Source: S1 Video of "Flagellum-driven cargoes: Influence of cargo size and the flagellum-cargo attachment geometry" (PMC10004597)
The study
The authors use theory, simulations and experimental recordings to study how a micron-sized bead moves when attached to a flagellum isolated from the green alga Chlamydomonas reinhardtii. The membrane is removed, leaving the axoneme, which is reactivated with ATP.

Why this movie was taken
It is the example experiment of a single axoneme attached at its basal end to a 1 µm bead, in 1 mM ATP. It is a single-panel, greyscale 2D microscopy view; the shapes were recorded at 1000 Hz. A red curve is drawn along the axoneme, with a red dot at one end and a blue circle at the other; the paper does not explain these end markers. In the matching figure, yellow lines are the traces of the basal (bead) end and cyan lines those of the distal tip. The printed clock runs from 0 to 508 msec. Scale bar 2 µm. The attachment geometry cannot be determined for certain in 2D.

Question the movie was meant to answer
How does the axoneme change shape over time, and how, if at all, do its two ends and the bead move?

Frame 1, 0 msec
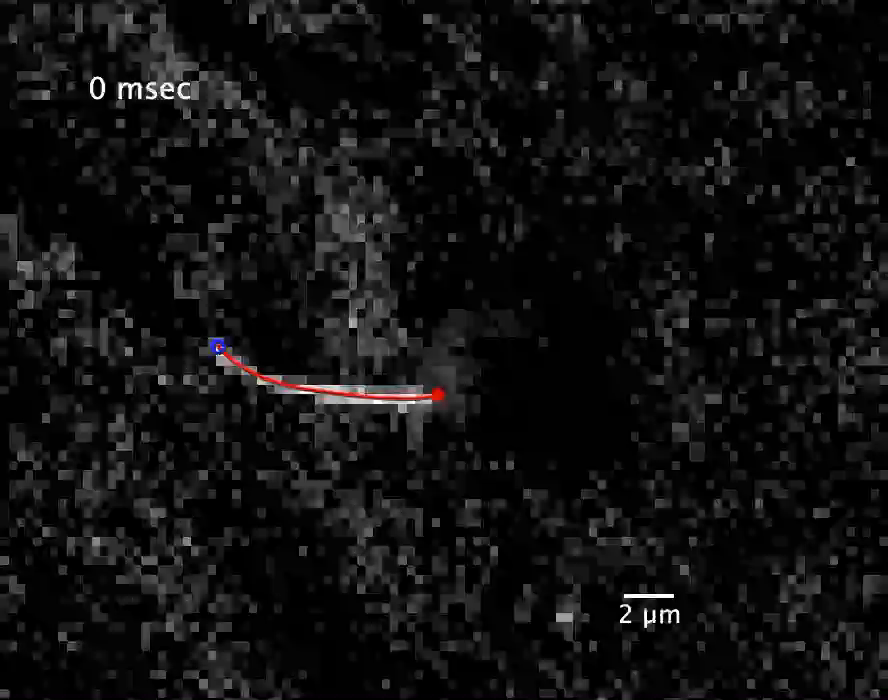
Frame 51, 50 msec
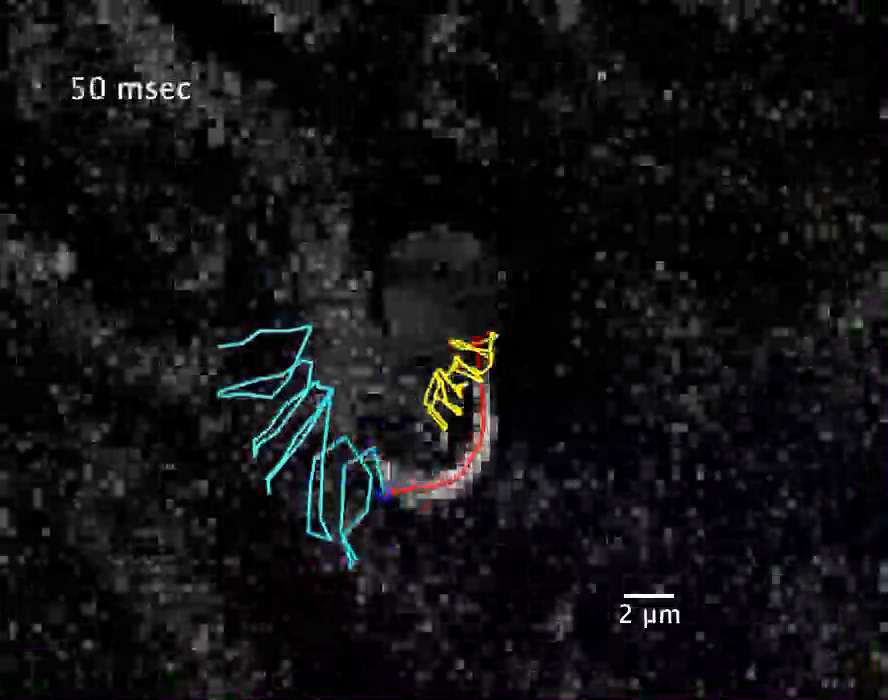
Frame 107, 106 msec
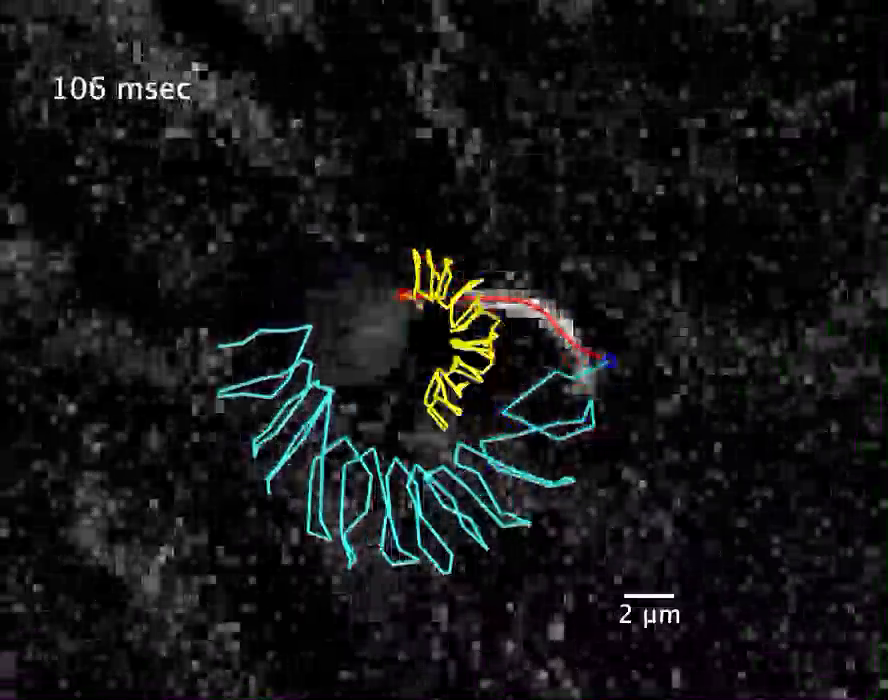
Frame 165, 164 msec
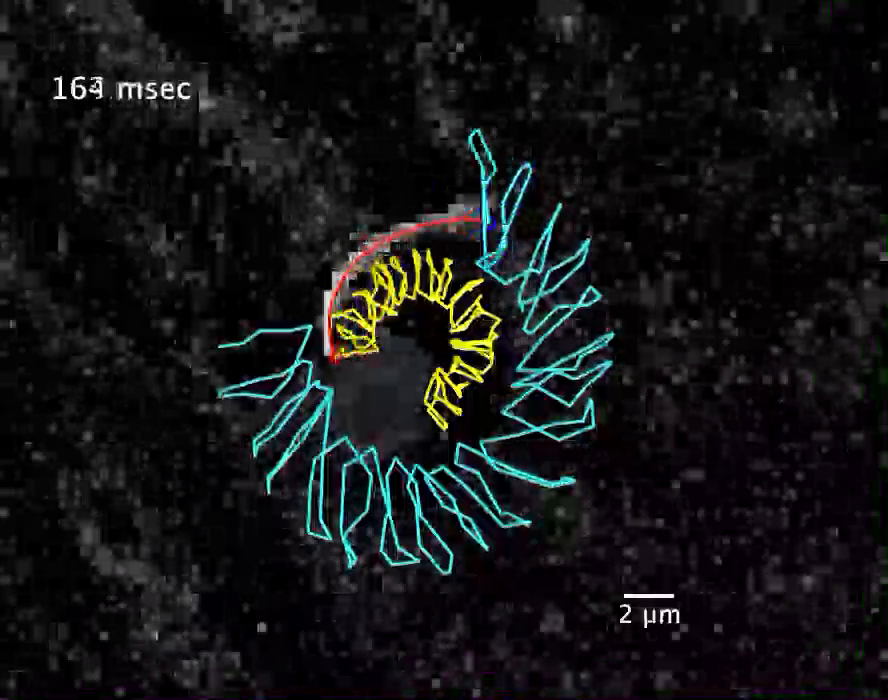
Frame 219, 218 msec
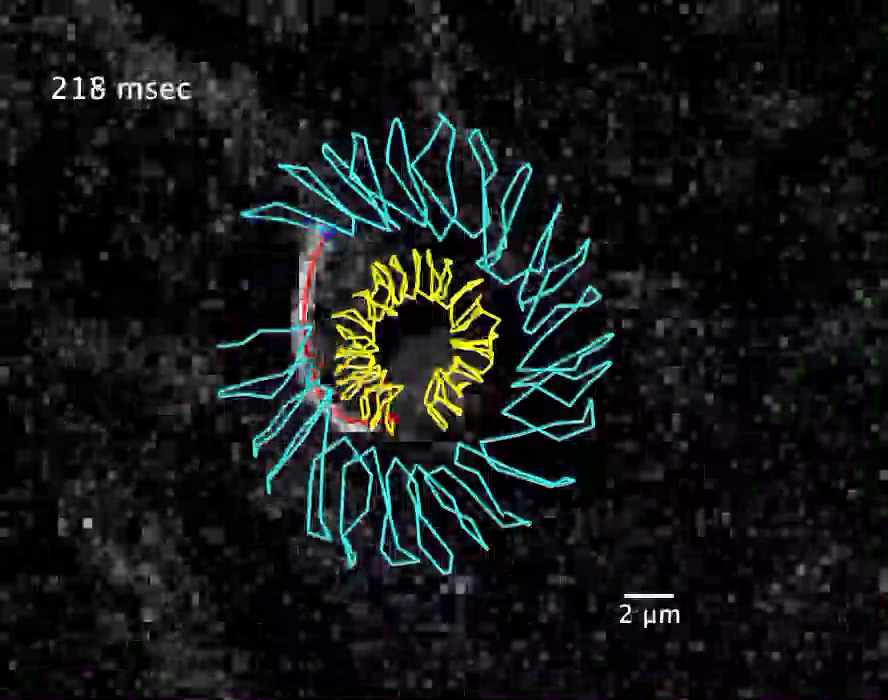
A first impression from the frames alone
Strong turn per beat is steady over two laps; static curvature may be enough to set it. Seen: all clear bends curve to one side (for example frames 15, 59, 131, 175, 282, 392), the bead end leads, and the axis closes two laps in about 508 ms at about 13° per beat, with interval estimates of 11-15° and no clear decline. Inference: such steadiness suggests a built-in bias from mean curvature or attachment geometry rather than random motor fluctuation. The static curvature cited in the notes, 0.25 rad/µm, means a radius of about 4 µm, which lies between the base and tip orbit radii, so curvature alone is a plausible cause. The bead staying on the concave side would also fit a sideways-attachment effect.

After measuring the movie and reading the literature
Steady circling of a bead-carrying axoneme
One beating flagellum core carrying a bead turns about 13 degrees per beat in the same direction for over a second; the source paper already reports this rate and attributes it to the permanently bent beat, but my traces of the beat account for only part of the size of the turn.

One Chlamydomonas axoneme pulling a bead by its basal end circles instead of swimming straight. The first reader saw this correctly. It bends to the same side in 98.6% of 215 well-fitted frames and turns counterclockwise at 24.8 rad/s, about 12.9 degrees per beat, once a 14% vertical stretch of the film is corrected. Two laps take 504 ms. In the longer film of the same event, 25 of 25 bins turn the same way, averaging 12.5 degrees per beat (SD 1.4, range 8.6-15.0), with the fourth lap slowest.

The interpretation holds only in part, and the size test came out against it. I traced the beat and asked resistive-force theory for the turn. In 11 time windows the median prediction was 2.7 degrees per beat without a bead and 4.5 with the bead at its measured place; none reached 13 (maximum 9.3). Averaging is not to blame, since synthetic beats were recovered within about 10%. Wave amplitude lost in tracing coarse pixels, or limits of the theory, may be. The paper also underpredicts, by a smaller margin, for another axoneme. So static curvature being 'enough to set' 13 degrees is not shown.

What does stand is direction and ranking. Predicted sign was right in 11 of 11 windows, removing mean curvature cut the turn in 11 of 11, and mirroring the bead reversed it in none. The second harmonic contributes sizeably. The reader's match of a 4-um radius to the orbit radii is no evidence, because turning also needs the travelling wave, squared. Nobody changed curvature or bead position in this axoneme, so cause is inferred. Bead side is uncertain too: concave in 76-86% of frames, with the contact hidden near the edge of a diffraction ring.

Other swimmers give one comparison each. A calcium-free one turns at 9.8 rad/s, less evenly; one with calcium at 0.94 rad/s. Bare wild-type axonemes circle counterclockwise at about 30 rad/s with no bead, which best supports a built-in bias (PMC4924999).

None of this is new. The source prints 24 rad/sec on Fig 1D, names static curvature as the cause, notes apparent asymmetric attachment, and compares this axoneme with theory in Fig S2. What I add is small: steadiness to 1.3 s, the stretched pixels, and a modelled split for one axoneme that fails to reach the measured size. The result is ordinary and already reported.

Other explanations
1. Curvature and concave-side bead jointly needed (about 20%). The measured bead centre raises the modelled turn over no bead by a median 4.5 against 2.7 deg/beat, still short of 13. Needs axonemes with resolved attachment; not available.
2. Sideways bead alone (about 3%). With mean curvature removed the measured bead centre gives a median 0.8 deg/beat, maximum 1.4; ideal waves without curvature give 0.8-1.2 at 0.35 rad/um and 3-4 at 0.5.
3. Second harmonic. Dropping it about halves the turn (5.5 to 2.8), so it is a sizeable contributor; alone it leaves under 1.2 deg/beat without mean curvature. Estimated from 9 frames per beat.
4. Random motor fluctuation as the cause: against it, 25 of 25 bins turn the same way. Steadiness by itself does not separate curvature from attachment.
5. Stretched pixels or overlay: real stretch but cannot create net rotation; S1 and S2 agree.
6. Surface or out-of-plane effects that could explain the missing magnitude: untestable in 2D.

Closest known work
PMC10004597 (source, opened): same recording, rate, proposed cause and theory. Left over: bin-by-bin steadiness to 1.3 s and a curvature/bead split for this axoneme.
PMC4924999 (opened at passages): bare wild-type Chlamydomonas axonemes circle counterclockwise at about 30 rad/s with static curvature about 0.25 rad/um; mbo2 mutants have 0.025. Same turning; no bead.
PMC8323821 (opened at passages): mean rotation of one flagellum linear in static curvature and quadratic in wave amplitude; tested on two-flagella apparatus, static curvature about 0.24 rad/um.
PMC5680276 (abstract opening only): sperm turning by second harmonic, tethered.
Ref. 14 of the source (Ahmad et al.) did not appear in the searches and was not read.

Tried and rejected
Rejected explanation: that beat averaging hides the true wave size. Windowed fits with free frequency still gave 2.7-4.5 deg/beat, and synthetic beats passed through the same step were recovered within about 10%. This control starts from curves, so it does not test loss in the image tracing. Scaling the wave by 1.4 would give 8-12 deg/beat, but nothing measured here justifies it.

First path tracing broke under the coloured traces; background subtraction improved it; a fixed-form curve fit gave final shapes. A ransac ellipse fit returned nothing, replaced by ring correlation. The worry that Fig 1 scale bars disagree was dropped after enlarging. S7 overall rate (0.94) is above the paper's about 0.60 rad/s because its first third is fast. S6 and S7 oscillate at 36.5 and 22.5 Hz in my axis signal; the paper gives 38.2 Hz for S6.

